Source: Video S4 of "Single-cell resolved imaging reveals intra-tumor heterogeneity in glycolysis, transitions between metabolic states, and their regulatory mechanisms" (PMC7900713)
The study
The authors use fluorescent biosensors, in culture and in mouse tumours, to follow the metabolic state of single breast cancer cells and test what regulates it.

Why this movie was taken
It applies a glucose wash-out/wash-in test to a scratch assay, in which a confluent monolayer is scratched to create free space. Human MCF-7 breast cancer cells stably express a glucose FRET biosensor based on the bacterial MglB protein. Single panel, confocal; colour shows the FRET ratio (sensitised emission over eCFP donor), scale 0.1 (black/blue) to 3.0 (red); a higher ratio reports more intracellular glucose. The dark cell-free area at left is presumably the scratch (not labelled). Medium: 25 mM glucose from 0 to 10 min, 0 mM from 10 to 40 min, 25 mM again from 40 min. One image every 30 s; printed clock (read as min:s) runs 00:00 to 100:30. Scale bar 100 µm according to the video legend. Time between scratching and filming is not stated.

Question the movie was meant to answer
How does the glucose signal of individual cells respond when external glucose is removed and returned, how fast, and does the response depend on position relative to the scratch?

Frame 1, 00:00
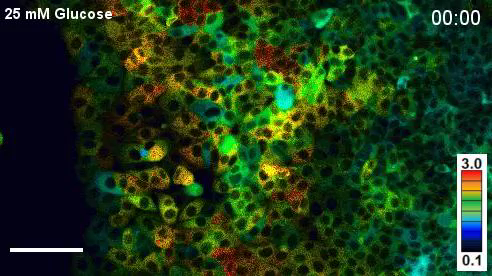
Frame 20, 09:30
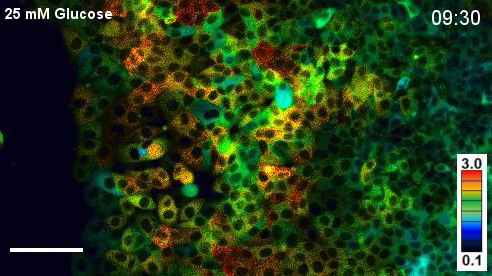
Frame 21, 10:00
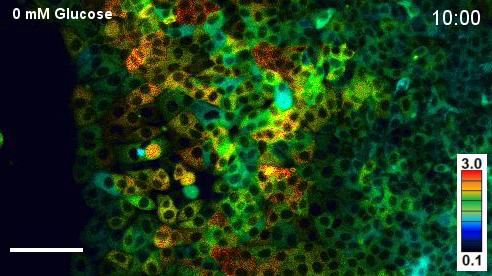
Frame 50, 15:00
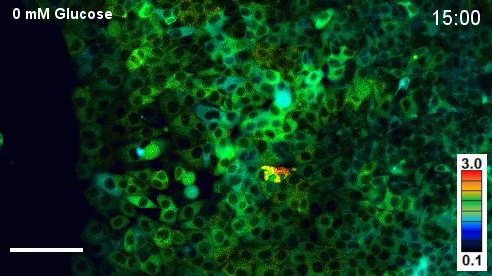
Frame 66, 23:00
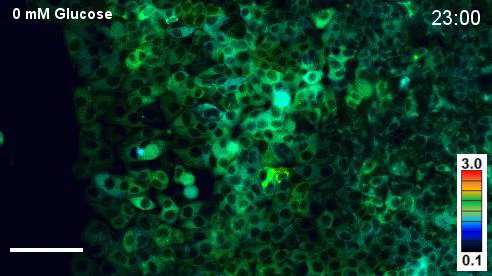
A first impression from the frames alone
Sharp-edged cell patches lose and then regain the same glucose rank, as if they remember a set point. Seen: several compact groups are high at 00:00, merge with their neighbours by 40:00, and re-emerge as high groups with recognisable borders by 80:00-100:30, while low cells beside them stay low. Neighbours share medium and density, so position alone cannot explain the borders. Inference: patches may be clones inheriting GLUT or hexokinase levels, or groups sharing glucose or regulatory signals through junctions. Sensor dynamic range could also be inherited in a clone.

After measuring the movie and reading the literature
Cell patches regain their glucose ranking after washout
In one filmed field of scratched breast cancer cells, the same small groups of cells became the high-glucose groups again after glucose was removed and returned, but this was not clearly repeated in a sparser culture and nothing in the movie shows why it happens.

Cells in one dish can hold very different amounts of free glucose. The first reader noticed that high-glucose patches in a scratched MCF-7 sheet fade when glucose is removed and reappear when it returns, and suggested a remembered set point.

First, what counts against a wide claim. The only other washout movie does not repeat the pattern: rank against the start is 0.67 at the end of removal and 0.61 at the end of the film, the same in well-tracked areas, and only 1 of 7 end-chosen patches beats a shifted-mask control. The tests needed for cause, namely lineage marks, an insensitive sensor in the same field, dye transfer and a second washout, cannot be run on these files.

In the scratched field the observation holds. I converted colour to an approximate ratio and followed cells by optical flow, treating repeated frames as single times. Across 333 cells, rank correlation with the start falls to 0.33 and returns to 0.83, or 0.81 with position removed. Of 84 top-quarter cells, 66 return to the top quarter and one falls to the bottom. The best-tracked 151 cells give 0.89. The match fades within one or two cell widths. Patches chosen at the start are again above their surroundings in 9 of 9 cases, 8 beyond the control; patches chosen at the end were already high at the start in 7 of 7, all beyond the control. The fading is nearly but not quite complete: a small excess remains in most patches at 40 min.

No memory process is needed. A cell whose transporters and enzymes change little in an hour will return towards its old steady state. Levels are not exactly reset: low cells finish higher here, and levels stay well below the start in the sparser culture.

The source paper already plots the core result. Figure 7D shows this field at three times and classes of cells re-separating in their starting order. The paper also reports faster uptake and use in high cells, ten-hour stability and inheritance by daughters. What remains is the spatial measurement, in one field. That patches are families of related cells is a reasonable inference from that inheritance. Shared local signalling or exchange through junctions, known in other cancer sheets, remains open. The finding is real in this field, largely published, and of modest interest.

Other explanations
1. Position or density gradient alone: rejected here as the full cause (rho 0.81 with position removed; 7 of 7 end-chosen patches beyond vertical-shift null). Local density or shared PI3K activity was not measured; about 20% as main cause of patches.
2. Inherited sensor brightness or dynamic range: brightness does not explain rank (rho 0.09; adjusted 0.78). The paper finds no link with sensor expression and a narrow 0 mM distribution (Fig S1C-E). Inherited maximum response was not tested cell by cell; the small 40 min excess in patches (0.01-0.08) is compatible with a slight sensor offset or slow decay. About 8%.
3. Sharing of glucose or signals through junctions inside patches: not tested. About 12%.
4. Residual signal never washed out: present but small; adjusting for it leaves 0.75. About 7%.
5. Display or tracking artefact: best-tracked cells give the highest return, 0.89; patch outline recognisable by eye. Under 3%.

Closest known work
PMC7900713 (source, opened): nearest. Same data; class-level return of rank, uptake rates, stability and inheritance are all published. Left as new: only the spatial measurement that patches return in place, in one field.
PMC8933717 (passages opened): single-cell glucose FRET uptake in heterogeneous cells; insulin and adipocyte size, no washout-return of patches in the passages read.
PMC9534548 (passages opened): solute exchange through Cx26 in colorectal monolayers; bears on the coupling rival, different cells and no glucose ranking.
PMC6418128 (abstract only): sister cells share transcriptional activity in mouse stem cells.
PMC5730373 (abstract only): single epithelial cell metabolic reporters; no patches in the abstract.

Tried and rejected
Position, intensity, 40 min residual and repeated frames do not account for the return in this field. Selection at the start does not either (reverse selection). Poor tracking does not. Exact set point: rejected by level shifts in both movies. Complete merging at 40 min: rejected. General repeat in Video S1: not found, and not rescued by restricting to well-tracked points. Different fractional washout in high and middle cells: little difference (0.50 v 0.55 at 13 min); slower fractional return of high cells (0.68 v 0.88 at 73 min) not pursued because hue calibration is approximate. My first filing counted Video S1 as a partial repeat; it is now counted as not repeating. A check failed on colour-bar printing and was rerun as a check.

